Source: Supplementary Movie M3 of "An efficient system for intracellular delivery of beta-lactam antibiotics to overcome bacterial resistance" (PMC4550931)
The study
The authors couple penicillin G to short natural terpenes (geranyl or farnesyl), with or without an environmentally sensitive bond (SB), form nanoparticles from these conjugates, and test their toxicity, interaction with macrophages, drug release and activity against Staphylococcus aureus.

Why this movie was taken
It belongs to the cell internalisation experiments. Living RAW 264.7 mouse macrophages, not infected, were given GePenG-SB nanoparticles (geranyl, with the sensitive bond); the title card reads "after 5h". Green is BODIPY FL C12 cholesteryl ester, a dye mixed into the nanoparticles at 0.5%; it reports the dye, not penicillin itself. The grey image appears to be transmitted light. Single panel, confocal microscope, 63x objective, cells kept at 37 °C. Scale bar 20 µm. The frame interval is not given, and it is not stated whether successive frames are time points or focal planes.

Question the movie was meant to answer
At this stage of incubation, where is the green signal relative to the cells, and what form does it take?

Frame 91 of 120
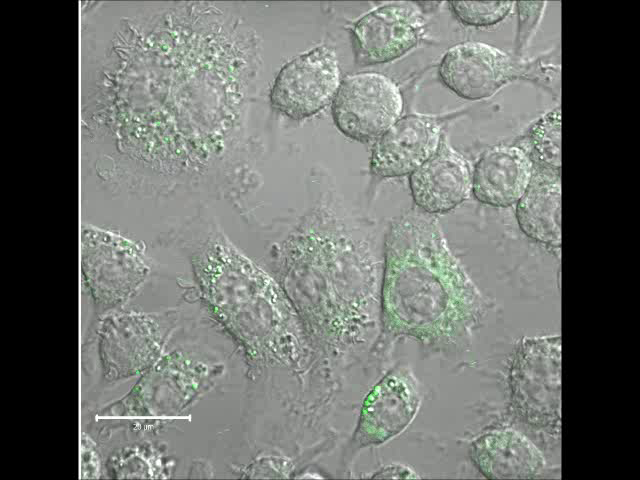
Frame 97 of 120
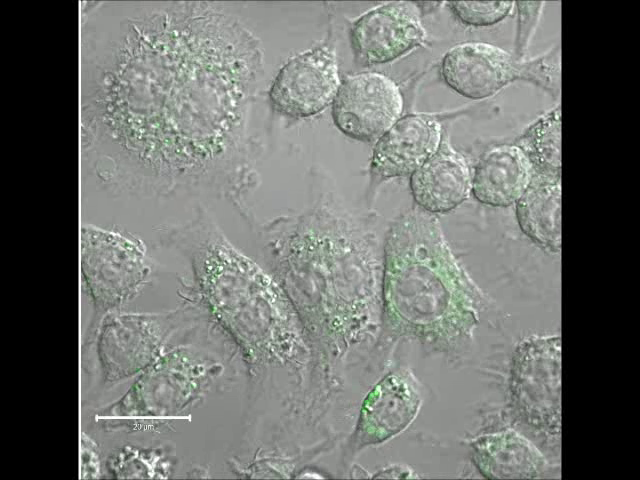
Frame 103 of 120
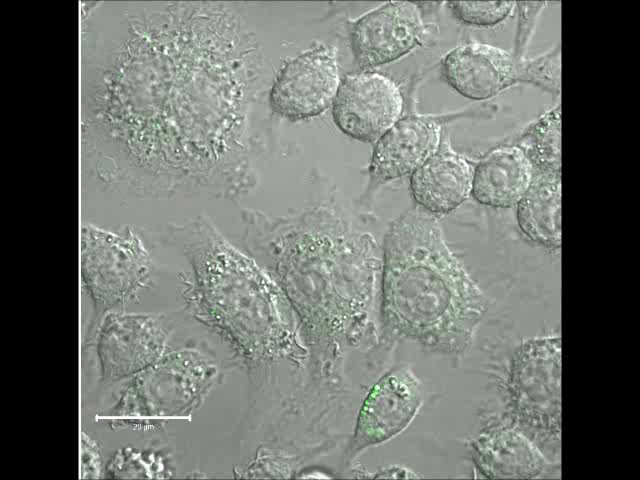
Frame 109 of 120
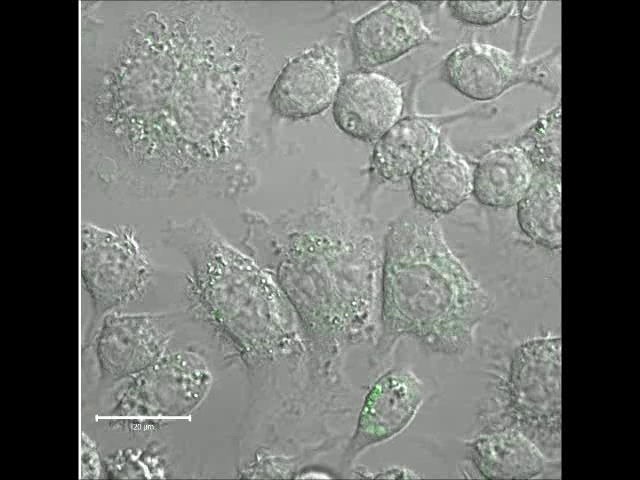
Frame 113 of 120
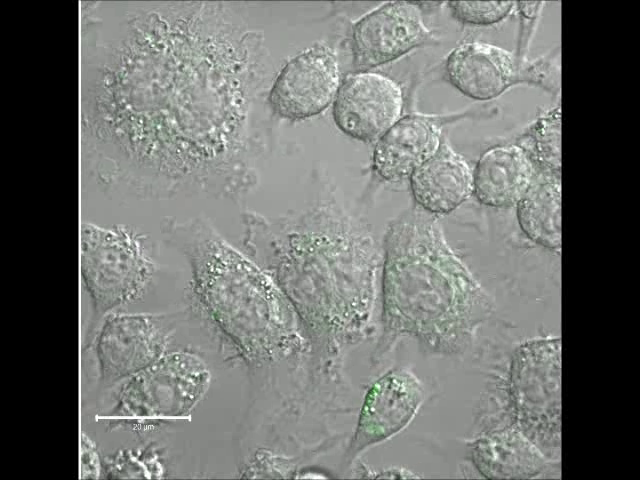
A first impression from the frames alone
Neighbouring macrophages hold the same lipid dye in two states, as haze or as discrete bodies. Seen: at frame 91 one spread cell carries a fine-grained haze around a dark nucleus, while adjacent cells in the same medium hold discrete spots. The arrangement persists as the signal fades. Known: a cholesteryl ester dye can stay in endosomes or lysosomes, be hydrolysed there, or reach the ER and lipid droplets. Inference: the haze cell may be at a later step of lipid processing, may have leaky lysosomes, or may have taken up free dye. If it were a processing stage, a geranyl carrier might deliver its contents beyond the lysosome in only some cells. One or two haze cells are too few to separate this from a cell-state difference.

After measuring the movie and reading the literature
Cells hold nanoparticle dye as haze or spots
Five hours after macrophages were given dye-labelled drug nanoparticles, 2 of 17 measured cells show the dye mainly as a cytoplasmic haze while neighbours show more dots; the split is a gradient, its cause is untested, and the paper already reports haze for this particle.

Macrophages swallow lipid particles into endosomes and lysosomes. A fluorescent cholesteryl ester carried inside can stay there as dots, or spread through internal membranes as a haze that spares the nucleus. The first reader saw both side by side in Movie M3.

What would explain the difference cannot be tested here: there are no organelle markers, no free-dye images, no viability marker, no z-stack, and no cell was seen to pass from dots to haze.

The contrast itself is present. In the first image 2 of 17 measured cells, one clear and one weaker, have strong diffuse green with little concentration in dots. In the clear one the ring around the nucleus reads 17.9 and the nucleus 3.1. But it is not two separate states: 15 of 17 cells carry some diffuse green, a spotted cell has more of it than the weaker haze cell, and others lie between. I read a gradient with one extreme.

Two limits matter. Green is stored in coarse video blocks, and hundreds of faint vesicles would look like this haze, though a few tens of bright ones would not. And the apparent faster fading of the haze cells disappears when measured between video keyframes, so I drop it.

With the same threshold there are no strongly hazy cells in the other measured movies: 0 of 14 with the same particle at 2 h, and with the farnesyl particle 0 of 17 at 2 h and 0 of 15 at 5 h. The 2 h movies are dim, so they are weak controls. The paper states the particle difference itself, calling the geranyl particle 'more diffuse' at 5 h, and Fig. 3B shows nearly all cells hazy. The odd cell in M3 is therefore the paper's typical cell; the many dotted cells in M3 fit its text less well.

The likeliest reading, about even odds, is dye spreading from endocytic bodies to membranes at different paces. HDL-delivered BODIPY-cholesteryl ester is known to reach Golgi, lipid droplets and ER within hours. Against a link to drug delivery, penicillin in cells is highest at 2 h and falls by 6 h, when the 2 h movie shows no strong haze. Free dye is a serious rival: alone it gives about half the geranyl-particle signal at 6 h.

The haze is already in the paper. What is left as new is an undescribed unevenness between neighbours, resting on 2 cells in one field. A free-dye control and single cells followed from 2 to 8 h with ER and lysosome markers would settle it.

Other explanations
1. Direct transfer of free dye (about 25%). For: dye alone gives at 6 h roughly half the GePenG-SB flow signal (about 25,000 against 57,000, read off Fig. 3A); dye leakage from carriers is known (PMC8399891 abstract). Against: FaPenG carries the same dye with more total signal at 6 h, yet 0 of 15 M4 cells reach the haze threshold, so leakage would have to depend on carrier. No free-dye image exists.
2. Many small faint vesicles blurred by optics and compression (about 15%). For: the simulation matches with 200-500 spots. Against: Fig. 3B, a still image with another compression, also shows haze.
3. Leaky lysosomes or a failing cell (about 5%). Viability not measured. Against: the haze cell stays spread with a clear nuclear outline to the end, which is weak evidence; IC50 72.5 ug/mL at 24 h is for the population.
4. Autofluorescence (about 5%, and mostly for weak haze in dim cells): no untreated movie; against, most cells in M1, M2 and M4 lack it, though display settings may differ.
5. Focus or bleaching cannot make the contrast, which is in the first image; a single plane could still miss spots above or below in the haze cell, and no z-stack exists.

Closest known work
PMC4550931 (source, opened): nearest; same movie, reports haze versus spots between particles. Left over: the difference between neighbouring cells in one dish, 2 of 17, undescribed.
PMC3875452 (opened in passages): HDL-derived BODIPY-cholesteryl oleate in endothelial progenitor cells reaches Golgi and lipid droplets, multivesicular bodies and lysosomes, then RER and mitochondria, over 0.5-4 h. Same: a BODIPY cholesteryl ester spreading to internal membranes. Different: carrier, cell type, electron microscopy; no cell-to-cell split in the passages read.
PMC4988379 (opened in passages): delivery route and time change BODIPY-cholesterol labelling; the LDL-delivered ester is hydrolysed and sent to membranes. Different: fluorophore on the sterol, no nanoparticles.
PMC8399891 (abstract; word search of the text gave no match): dye leakage can mislead about particle location.

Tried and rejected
Faster fading of haze as a sign of a separate dye pool: whole-clip ranks 1 and 2 of 17, but lost within keyframe intervals. Link between green concentration and refractile bodies in the grey image, 17 cells: none (Spearman -0.25, p=0.32; with texture 0.27, p=0.30); the refractile-body counter was not validated on a positive case. Grain in the haze as fluorescence: ring texture falls only 20.2 to 18.3, and other cells drift as much. First control measurement of M1 and M4 used a whole-field background and was replaced by; M1's typical median changed from 0 to 1, still inside its background spread (99th percentile 3). Large jumps in M1 at frames 97 and 109 are around a page-wipe transition.

